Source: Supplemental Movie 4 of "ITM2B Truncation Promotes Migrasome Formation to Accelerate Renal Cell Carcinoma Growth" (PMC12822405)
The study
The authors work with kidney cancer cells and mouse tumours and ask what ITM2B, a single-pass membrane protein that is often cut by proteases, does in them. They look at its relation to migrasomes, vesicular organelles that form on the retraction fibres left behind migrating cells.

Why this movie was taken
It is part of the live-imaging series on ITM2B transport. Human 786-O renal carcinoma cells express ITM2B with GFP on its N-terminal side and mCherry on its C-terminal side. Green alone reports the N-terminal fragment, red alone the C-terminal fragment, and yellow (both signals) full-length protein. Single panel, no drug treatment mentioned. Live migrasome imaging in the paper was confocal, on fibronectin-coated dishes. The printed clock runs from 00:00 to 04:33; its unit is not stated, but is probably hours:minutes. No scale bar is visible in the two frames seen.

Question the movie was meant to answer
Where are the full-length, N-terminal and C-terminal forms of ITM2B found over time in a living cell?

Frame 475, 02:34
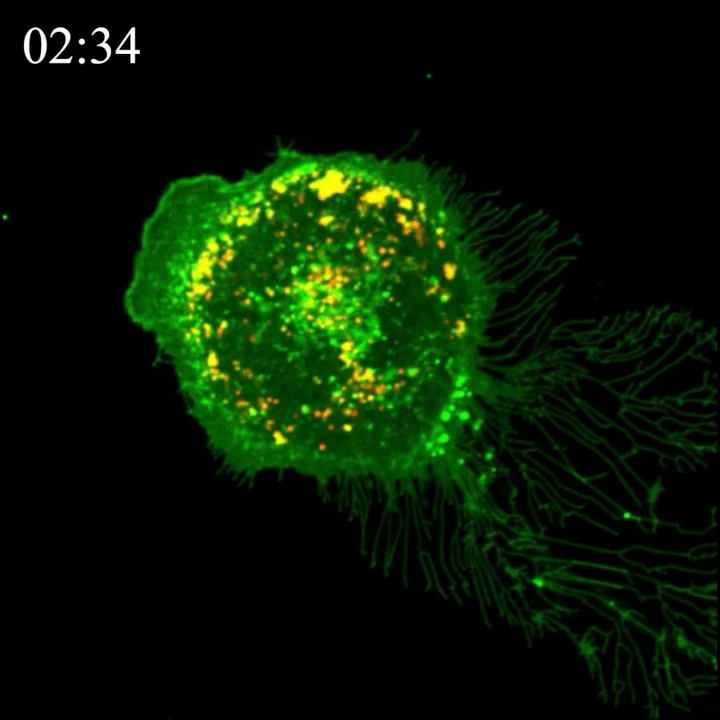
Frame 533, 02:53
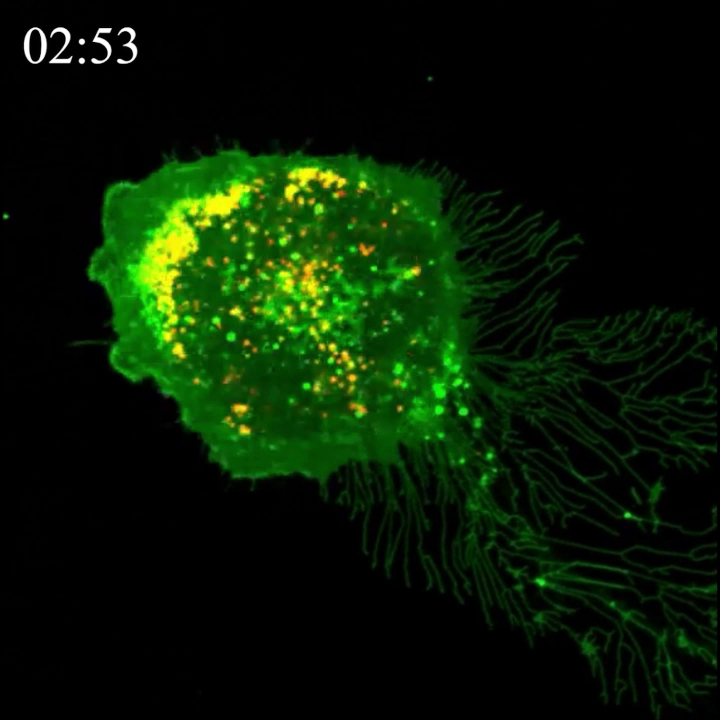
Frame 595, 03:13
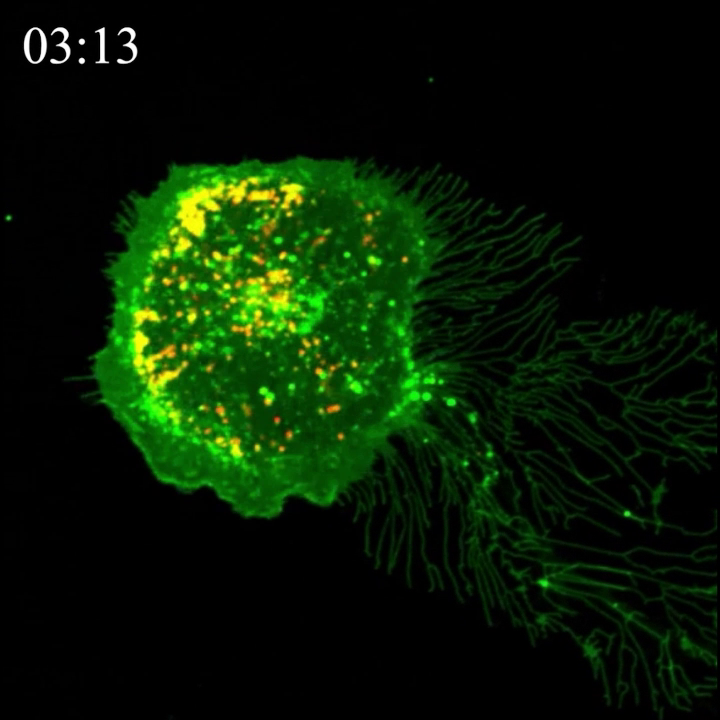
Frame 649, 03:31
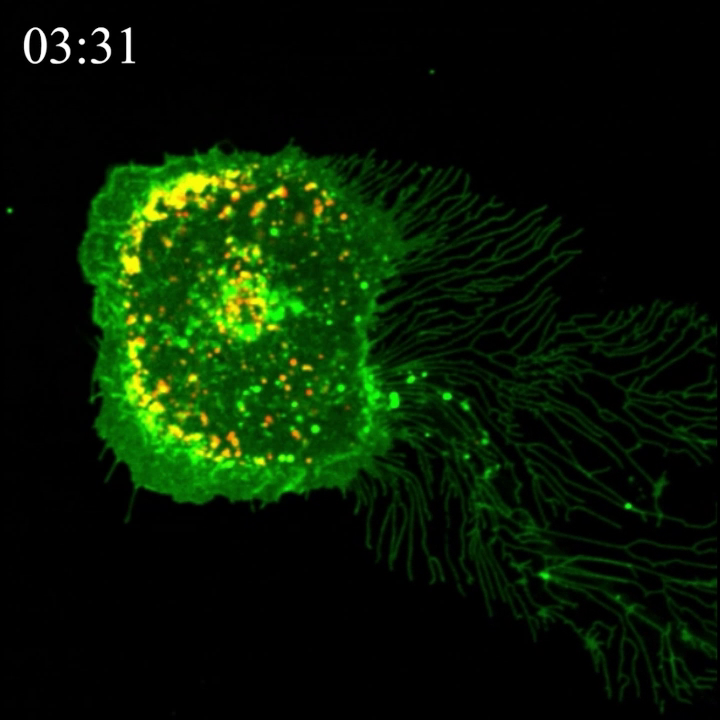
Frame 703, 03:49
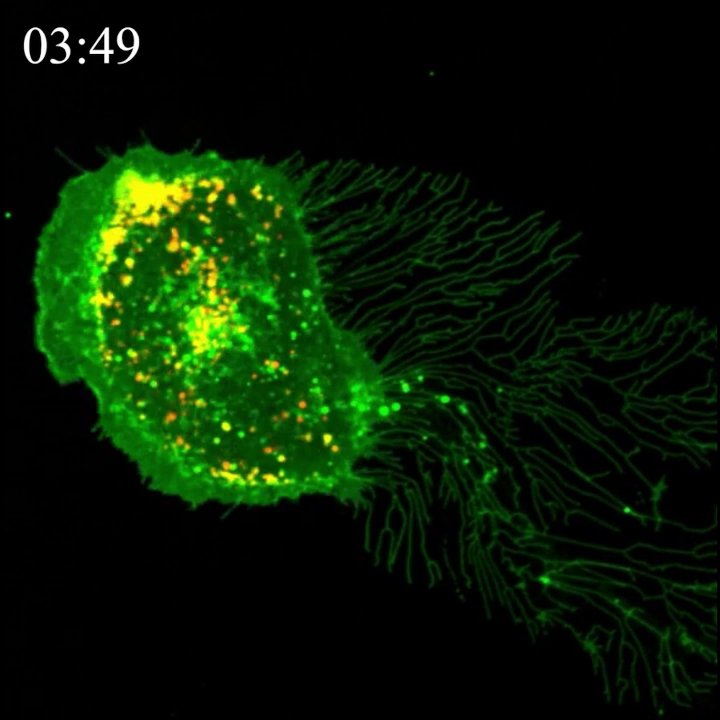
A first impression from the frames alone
Round GFP-only bodies are left behind at one rear corner only. The upper rear withdraws at least as far as the lower rear and lays down a wide fan of long fibres, yet that fan carries no obvious round GFP bodies. The round bodies lie on fibres leaving the lower rear corner and along the dense, branched seam behind it, which traces the earlier path of that corner (02:34-04:33). The same corner holds the crowded rear-margin spots from about 01:39. The cell may therefore have a local exit site where N-terminal-form compartments are captured and shed, rather than losing them wherever membrane retracts. Alternatives are a thicker tail that simply traps nearby endosomes, or stronger adhesion there. The notes describe the stranding but not this restriction.

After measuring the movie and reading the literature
In one cell, one rear corner shed bodies
In one crawling kidney cancer cell, all ten clearly round, mainly green ITM2B bodies counted on newly exposed fibres lay behind one rear corner, where such compartments were already crowded; whether that corner also releases them more readily is untested.

What could not be tested comes first. This is one cell with no adhesion or organelle marker and no perturbation, so the cause is open. The bodies also lie in a chain: treated as groups, the evidence falls from p=3e-5 to 0.006 (five groups at 30 px) or to nothing (one group at 40 px).

What is seen is clear. As the cell crawls it leaves fine fibres, and on those exposed from frame 305 on, all 10 of 10 clearly round bodies, or 15 of 18 with faint ones, lie behind the lower rear corner. The upper fan has 1.8 times as much fibre. Both are sharp in the same frame. The bodies are mainly, not purely, green (red/green 0.10-0.35). The older part of the trail has only two, so this is a later phase.

The corner was already rich in such compartments: large green-only spots were five times denser in the margin there. The cluster stays with the corner and bodies appear behind it in sequence. Uneven supply is therefore the simplest main cause, about 55% likely to be enough.

Checks against that reading weaken it. Some of the supply at the edge is bodies already leaving; excluding the outer 12 px reduces the excess to 3.4-fold, and in the last period to 1.2-fold. In that period the corner left four bodies and the upper fan none, where 5.3 would be expected (p=0.034). Over all choices of boundary and depth, supply-corrected p runs from 0.009 to 0.22. Extra capture or release at the corner is thus possible, not shown.

The authors describe immobile basal vesicles that are uncovered as the cell leaves. My linked spots seem to move with the corner, but links merge and a search window is occupied by chance 68% of the time, so I cannot decide.

Movie 2 offers a likeness, 14 of 17 bodies in a band with a third of the fibre length, chosen after looking. It is not a replication, and the other four movies opened cannot test it.

Fig. S3F appears to show this cell, flipped, boxed on this corner; the restriction is visible but unremarked in the passages read. Rear gathering of carriers that enter migrasomes is known (PMC11291916). What is left is the inequality within one rear, in one cell. Counting several cells with SMS2, adhesion and endosome markers would settle it.

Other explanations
1. Extra capture or release at this corner, beyond supply (about 25%). For: the late-period and inner-margin tests above. Against: one cell, chained counts, p 0.19-0.22 with the boundary at y=340; no marker. Higher adhesion at the corner is one version and is untested.
2. Immobile basal vesicles uncovered as the cell leaves, the authors' account (about 15% as the main cause). Could act inside the corner. Back-linked spots move tens of pixels with the corner before settling, which fits poorly, but tracks merge and a 9-px window there holds a spot by chance 68% of the time: cannot tell. Spots were found within 9 px of the final place for 14-88 min before exposure, which does not discriminate either.
3. Thicker tail holding more of everything (about 3%). Mean green is only 13% higher, but this is a weak proxy for thickness.
4. Swelling in place on fibres (about 2% for these). Most bodies are bright round spots in the margin before exposure; true swelling is visible in Movies 2, 3 and 9.
5. Focus, display or compression: excluded as the cause, both fans being sharp in the same frame.

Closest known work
Nearest opened: PMC11291916 (passages). In L929 cells, secretory carriers (Rab8a, Rab11a, Myosin-5a) polarise to the rear and enter migrasomes. Same: cargo compartments gather at the rear and are then deposited on fibres. Different: rear against front, no ITM2B. Left as new: unequal shedding between two retracting parts of one rear, in one cell.
PMC12822405 (source, opened): same cell and stranding; restriction unremarked.
PMC11473597 (review, passages opened): SMS2 foci pre-set migrasome sites; migration persistence, speed and rear width affect number. Same: deposition has spatial determinants. Different: no comparison within one rear.
PMC10397319 and PMC9950420: search listings only, not opened.
Five searches gave no one-corner report; open titles and abstracts only.

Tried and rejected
Immobility before exposure, by backward linking and a 9-px window: no decision, crowded corner. Thicker tail from mean green: 13% difference only, weak proxy. Supply inflated by bodies already shed: excluding the outer 12 px lowers the ratio from 5.0 to 3.4, so this did matter and weakens the supply account. Independence of bodies: fails, chain. Whole-trail effect: few round bodies in the old trail. Strict GFP purity: R/G up to 0.35. Could not be run: adhesion, SMS2, TSPAN4, Rab7 or LAMP1 markers, EM, more cells.

